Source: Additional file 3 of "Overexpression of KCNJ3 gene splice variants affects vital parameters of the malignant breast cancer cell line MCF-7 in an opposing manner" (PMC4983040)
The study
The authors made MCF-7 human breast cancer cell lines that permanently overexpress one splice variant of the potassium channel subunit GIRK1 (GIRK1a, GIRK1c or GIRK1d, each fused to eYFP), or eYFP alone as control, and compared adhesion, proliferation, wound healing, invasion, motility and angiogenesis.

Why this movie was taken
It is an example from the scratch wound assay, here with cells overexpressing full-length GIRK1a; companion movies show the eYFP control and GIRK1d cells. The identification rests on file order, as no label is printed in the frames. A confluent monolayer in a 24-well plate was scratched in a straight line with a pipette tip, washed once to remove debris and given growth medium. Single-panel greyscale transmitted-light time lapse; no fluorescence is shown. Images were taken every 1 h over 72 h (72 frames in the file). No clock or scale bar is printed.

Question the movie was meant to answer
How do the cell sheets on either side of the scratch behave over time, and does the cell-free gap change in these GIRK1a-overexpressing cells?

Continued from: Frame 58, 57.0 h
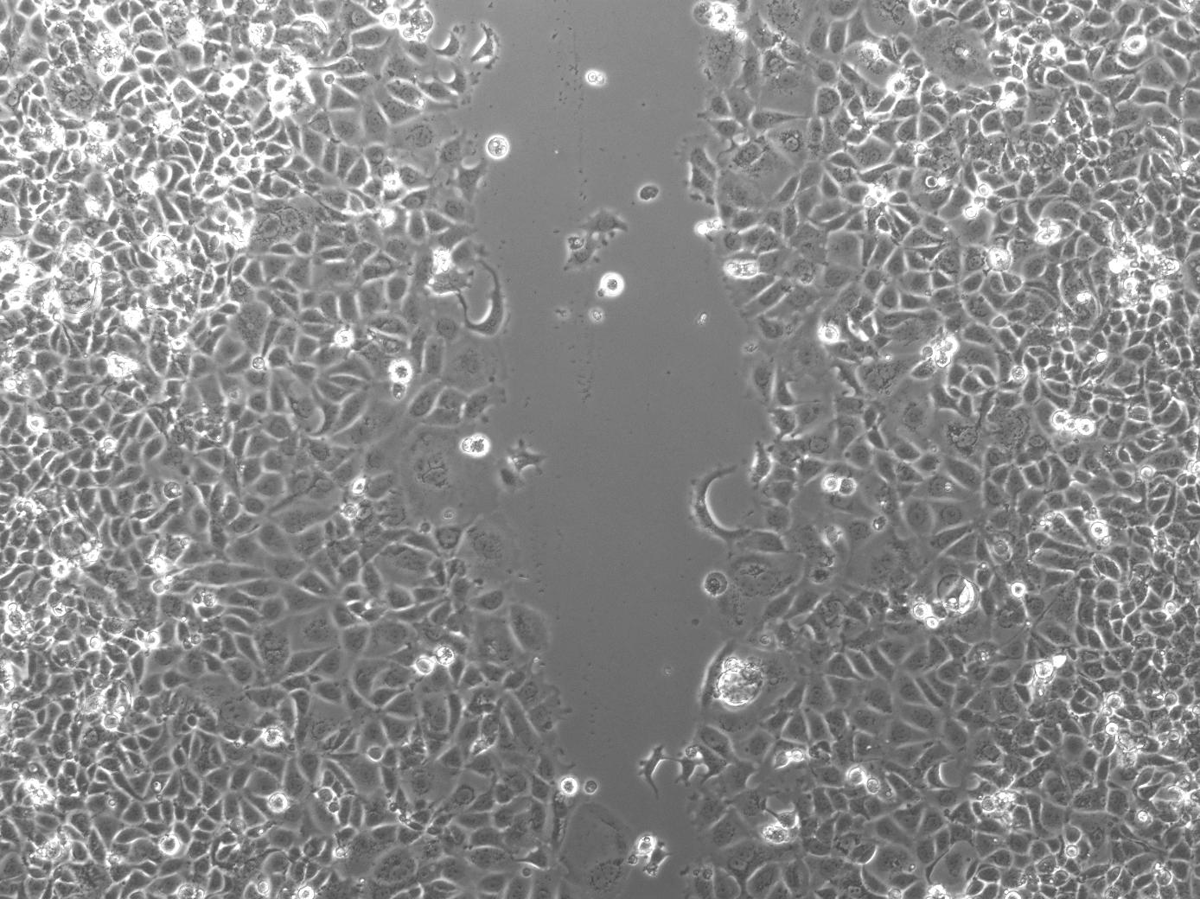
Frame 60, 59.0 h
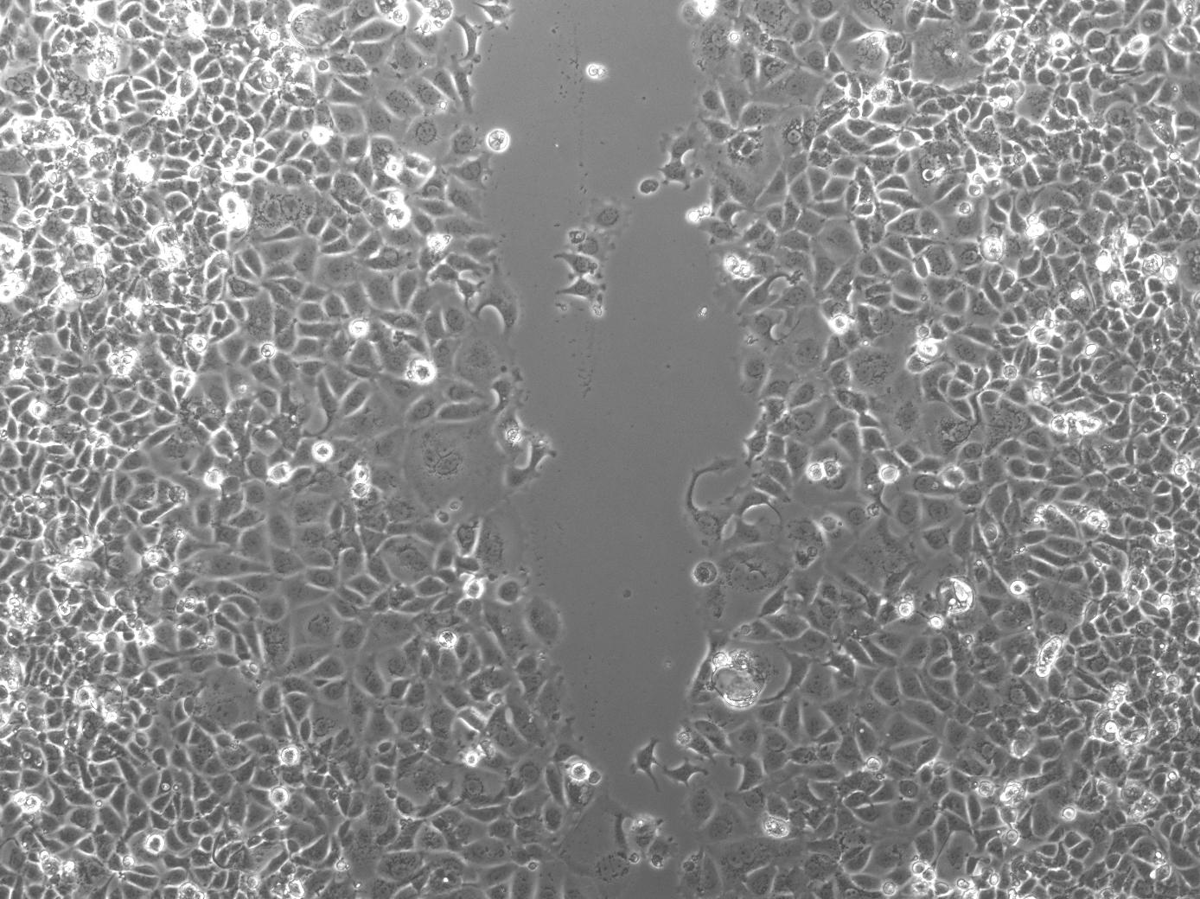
The isolated colony in the gap grows again, most likely from three cells to four, so the sister's rounding at 57 h was mitotic. It is two-lobed at 58 h, and by 59 h two spiky bodies are regaining the substrate there. This division comes about 25 h after its birth, close to the other lineage's 22 h, so retraction did not prevent either cell from cycling. Beside the formerly heaped border, another round cell becomes a doublet at 58 h and is replaced by angular cells at 59 h, probably adding a division at the front.

On that border, the large crescent becomes broader as its opening partly refills. Opposite, the big crescent instead thins into a kinked arch, with a second opening behind it. Farther up, a border cell retracts into a crescent at 58 h and a star by 59 h, still anchored ahead of its neighbours.

The gap narrows by roughly 12%. Near its lower end, spread cells between the margins nearly bridge it.

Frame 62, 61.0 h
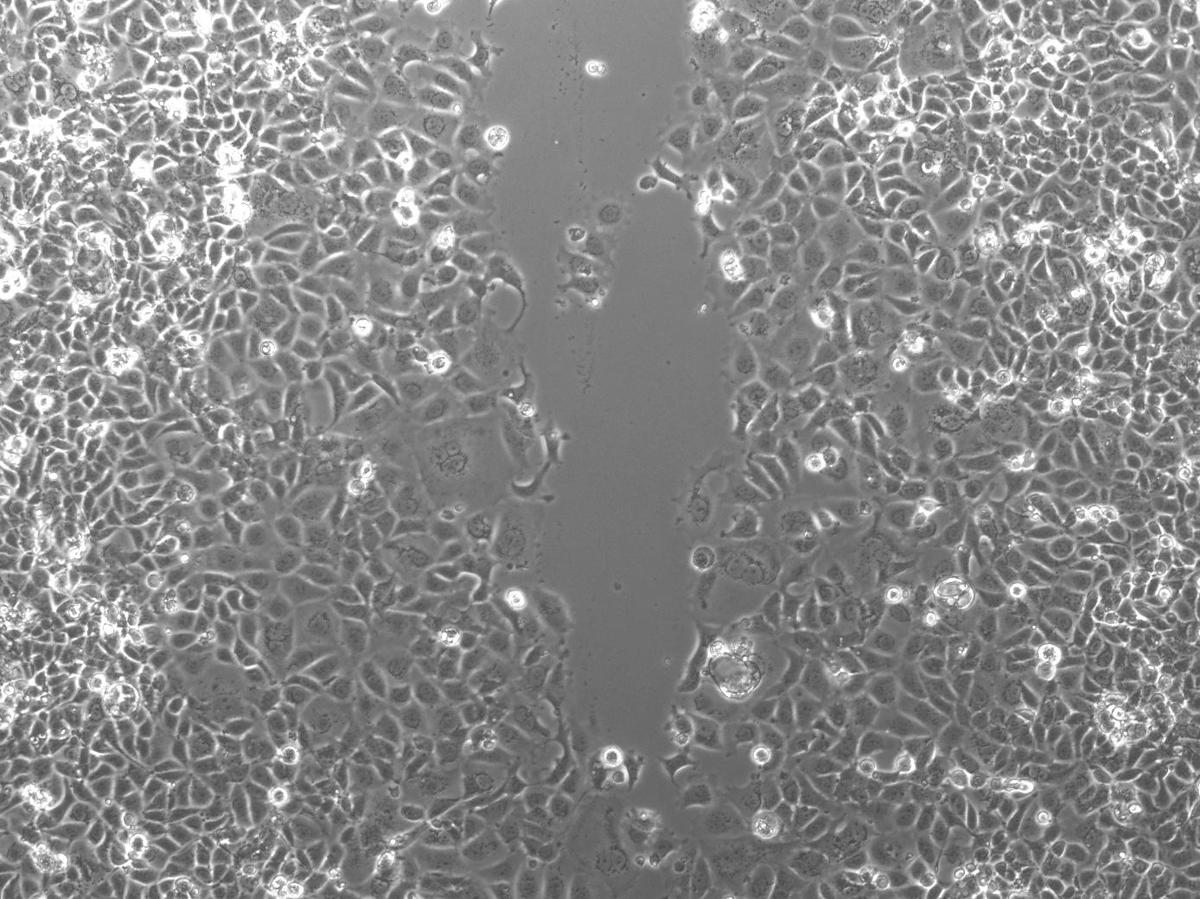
The newest cells in the gap colony begin to re-spread, which supports the second division there. The spiky bodies seen at 59 h are broader by 60–61 h and lie against their neighbours, though the lowest is still narrow.

Border cells keep cycling between collapse and spreading. On the repeatedly breached border, the thin kinked arch shortens and thickens at 60 h, then flattens into a cell with a visible nucleus by 61 h, so that strand was probably a living, retracted cell. Opposite, the large crescent that was refilling reopens at 60 h and is drawn into a hooked arch by 61 h, so recovery need not last. Well behind that edge, a smooth oval opening widens between curved cells, suggesting that retraction or tension reaches the sheet interior.

Deeper in that sheet, a round cell becomes two-lobed at 60 h and is gone at 61 h, probably a division. A doublet in the breached sheet persists unchanged, however, so doublets alone are weak evidence of mitosis. The gap narrows by roughly 10–15%. At its lowest end the two margins and small cells spread between them now almost touch, so fusion is about to begin there.

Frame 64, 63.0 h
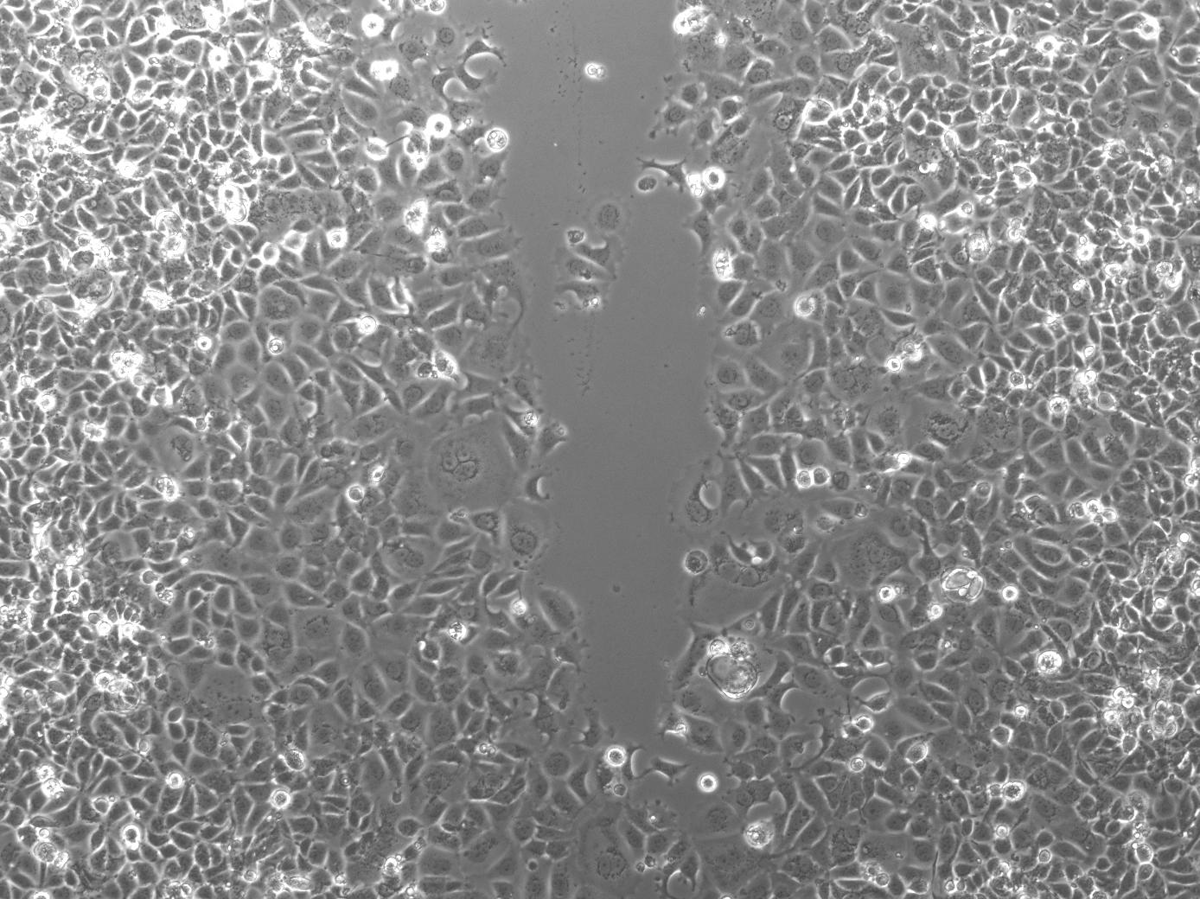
The two sheets meet at the lowest end of the wound. By 62–63 h spread cells from both margins, with small cells that had settled between them, form a continuous layer there, so a local bridge exists while the gap above stays open. The gap narrows by roughly 5–10%.

Collapse and recovery continue along the breached border. Toward the upper end, a front cell shrinks to a narrow spindle at 62 h and appears to spread again by 63 h. Between the front round cell and the refractile cluster, a smooth area lies beside a flat multinucleate cell; it may be this cell's very thin lamella rather than an opening.

Opposite, the hooked arch relaxes as cells spread across most of its opening, so that retraction was reversible too. New crescents form at the upper end. The smooth oval opening inside this sheet is no longer distinct, probably covered by spreading neighbours.

In the gap, one cell from the colony's first division turns concave without leaving its site, while the pair from the second division spreads or stays narrow, so retraction does not track the most recent division.

Near the lower end, a small spread cell narrows at 62 h and a round one occupies its place at 63 h, perhaps entering mitosis. The persistent doublet still has not re-spread, keeping doublets weak evidence of division.

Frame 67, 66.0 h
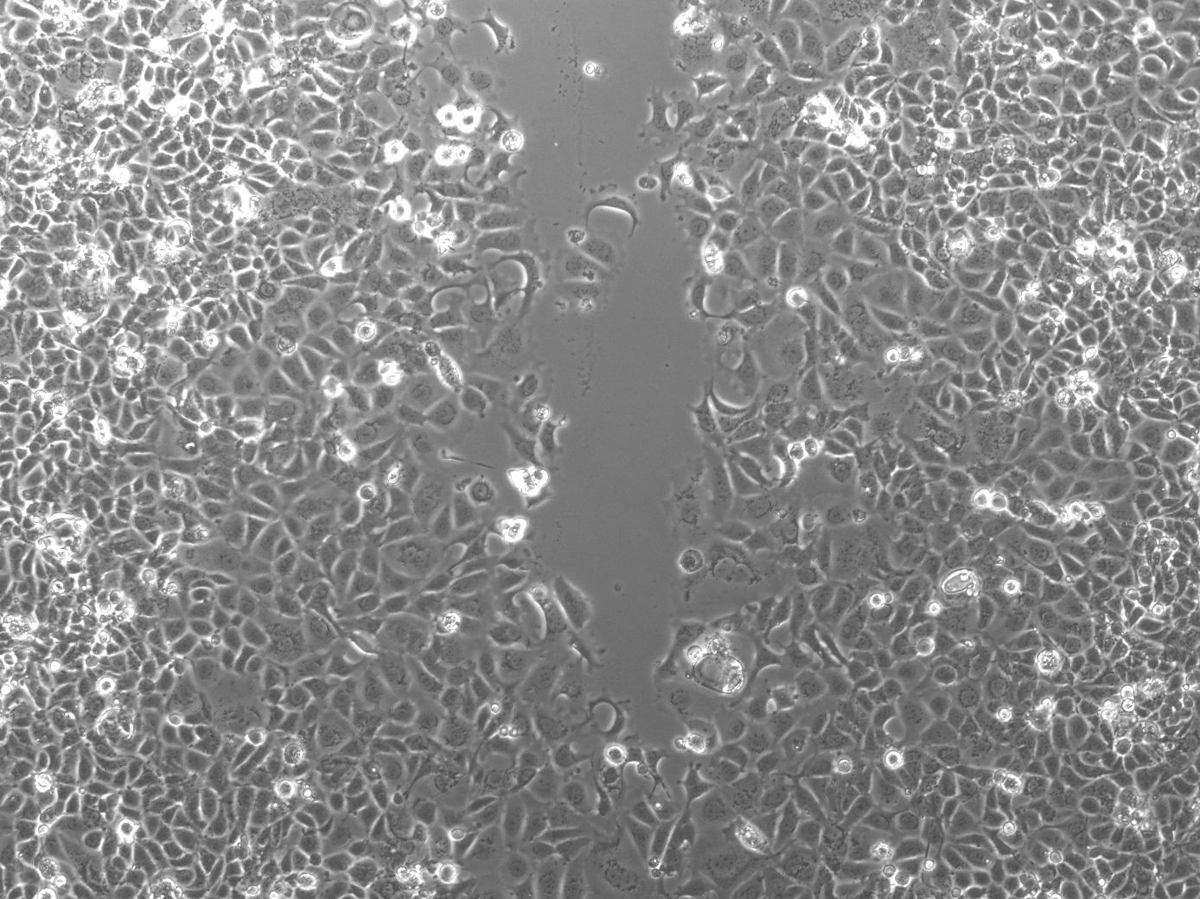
The two large, flat cells at the formerly heaped margin abruptly round up, temporarily giving ground as the sheets advance. Both are still spread at 64 h, the upper one huge with about three nucleus-like bodies, suggesting a multinucleate, probably polyploid cell. By 65 h each is bright and round, and a long retraction fibre still ties the upper cell to its old footprint, a smooth space its neighbours have not refilled by 66 h. Both are lobed at 66 h. Mitosis fits best, and the upper cell's several lobes could reflect multipolar division, but blebbing before death remains possible until daughters re-spread.

In the gap, the angular colony cells flatten again, while the upper one, flat through 65 h, collapses into an arched crescent by 66 h. On the repeatedly breached border, a large crescent at 64 h largely refills within two hours, but new arches appear farther up and opposite. The remaining gap, now small, narrows by roughly 15–25% in three hours.

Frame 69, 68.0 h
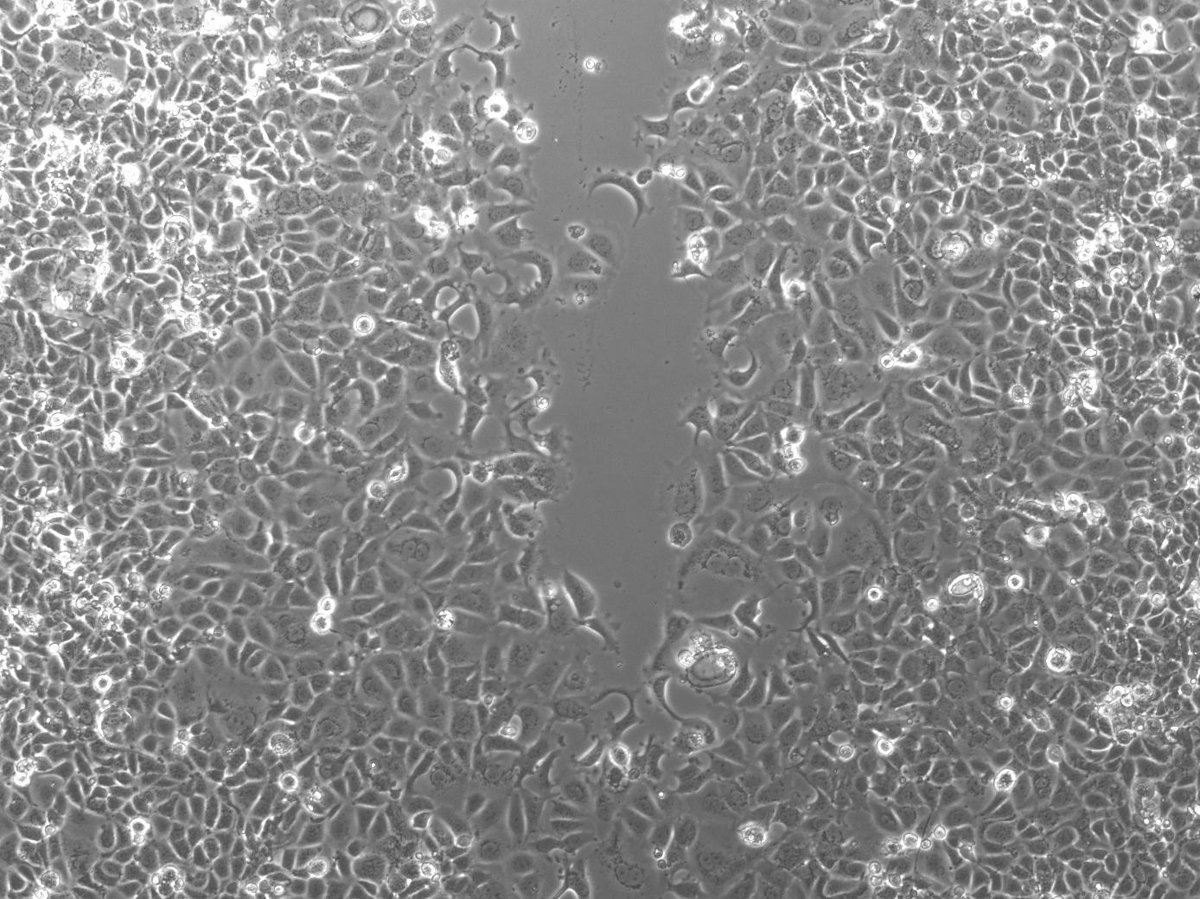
The two large border cells that rounded up at the formerly heaped margin were most likely dividing, because they return to the substrate rather than break apart. Their bright lobes dim into several smaller bodies by 67 h, and granular, elongated cells lie flattened there by 68 h. How many daughters the multinucleate cell produced cannot be counted, so multipolar division remains a guess. Neighbours and probable daughters cover much of its vacated footprint, restoring the front, though crescent-edged openings persist behind it.

Retraction and recovery continue elsewhere. On the repeatedly breached border, spreading cells replace the long thin arch toward the upper end, while an opening beside the refractile cluster enlarges around a star-shaped cell. The bridge at the lower end stays closed, and the gap's lower tip moves up as cells from both sides join above it. New arches frame this tip, so joining there is still uneven.

In the gap, the colony's upper cell stays a crescent, but one tip now reaches a round cell beside the breached sheet, perhaps making contact. The remaining gap narrows by roughly 15%.

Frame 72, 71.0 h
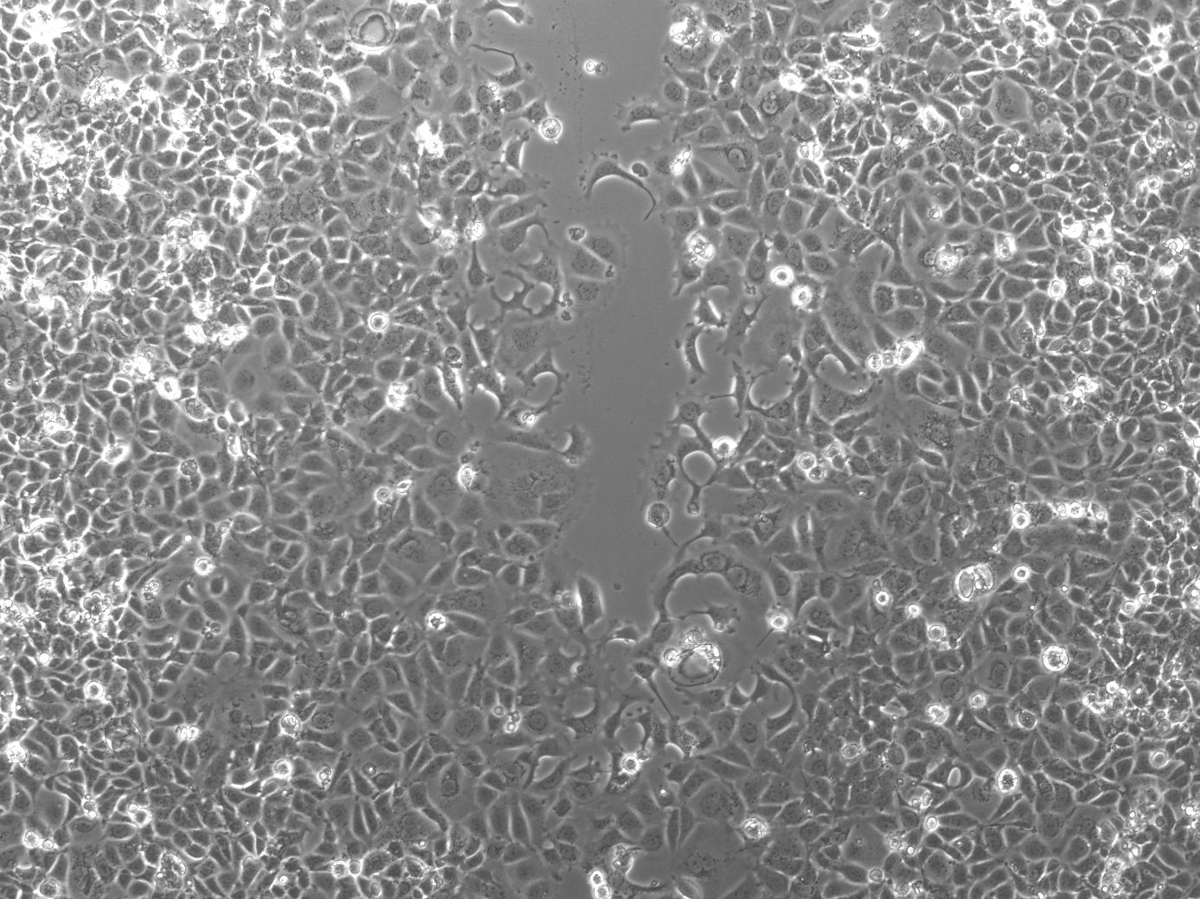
The sheets zip together from the lower end of the wound: the bridge formed there earlier stays closed, and cells from both sides keep joining above it through 70–71 h, although small crescent-edged openings remain. At the formerly heaped margin, the granular products of the two 65 h roundings re-spread into a broad, thin front by 70–71 h. This supports division over death, but their number still cannot be counted.

On the repeatedly breached border, a flat cell above the front round cell retracts at 69 h, its neighbours form hooked arches by 70 h, and smaller ring-like openings remain by 71 h. A larger multinucleate cell there, flat through 70 h, collapses within an hour into a thick arch over the refractile cluster. The gap colony's upper cell stays a crescent, while the formerly heaped sheet now nearly reaches the flat colony cells.

The remaining gap narrows by roughly 20–25% in three hours, mostly along its lower half, leaving about 6–8% of the starting area open above the bridge. In the companion movie of eYFP control cells about 38% of its gap is still open at this time. Closure is further along here, but one field of each line cannot show that GIRK1a is the cause.

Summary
MCF-7 cells close this wound as two joined epithelial sheets. Border cells extend thin, flat fronts while followers broaden and remain largely connected, consistent with collective crawling, though traction and junction proteins are not visible. In the first hours, folded and compressed margins also re-spread. Division adds some cells, including pairs at the front, but its share cannot be measured here. Closure is steady: about 42% of the gap is covered by 27 h, two-thirds by 47 h and four-fifths by 59 h.

From about 15 h, border cells repeatedly leave openings behind arched strands, then reseal them, often within 1–3 h. Isolated cells show the same collapse, partly at 29 h and fully from 47 h, so retraction between persistent adhesions explains much of it; pull from neighbours may add to it. A survivor in the gap divides at 33 h, and its daughters probably divide at about 55 and 58 h. Two large border cells round up at 65 h and re-spread by 71 h. The sheets meet at the lowest end of the wound by about 62 h and zip upward, but the upper part stays open.

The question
The movie clearly answers how these sheets behave and whether the gap changes. Both sheets advance collectively from opposite sides, and local retractions never stop them. By 71 h about 92% of the gap is covered, with a stable lower bridge but incomplete closure above. The gap loses about 2% of its starting area per hour in the first 9 h, about 1.3% per hour from then to 59 h, and about 0.9% per hour afterwards, when part of the margin has already fused.

In the companion movies, with similar starting gaps, the eYFP control covers about 62% and the GIRK1d cells about 50% by 71 h. This field is therefore the fastest, and it is ahead within the first 9 h, which division alone is unlikely to explain. That is one field per line, with different margins, and the identities come from file order. A later study found only a small, non-significant rise in wound healing rate when GIRK1 was overexpressed in MCF-7 cells (PMC6917815). Replicate fields, with proliferation separated from migration, are needed before crediting GIRK1a.

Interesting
1. Flat cells collapse into crescents within an hour and often re-spread, increasingly late in the movie. Similar arches appear in the eYFP control movie by 15 h, so extra GIRK1a is not required. This could reflect bursts of RhoA–myosin contraction, cell-volume changes, or stress from prolonged imaging. Reversible retraction is well supported; its cause is unknown. Count collapses blind in all lines, reduce illumination, image RhoA, calcium and volume, and inhibit ROCK.

2. Isolated survivors probably form a small colony, with cycles of about 22 and 25 h, yet migrate little. Sheet contact may direct migration more than it permits division. The first division is well supported, the later two moderately. Track nuclei with a cell-cycle reporter at shorter intervals, comparing sparse cells with sheets.

3. A huge border cell with about three nucleus-like bodies rounds up, becomes lobed and apparently returns as several bodies. It could be a polyploid cell dividing in a multipolar way; confidence is moderate for mitosis, low for multipolarity. Label histones, tubulin and membranes, then follow daughter survival and ploidy.

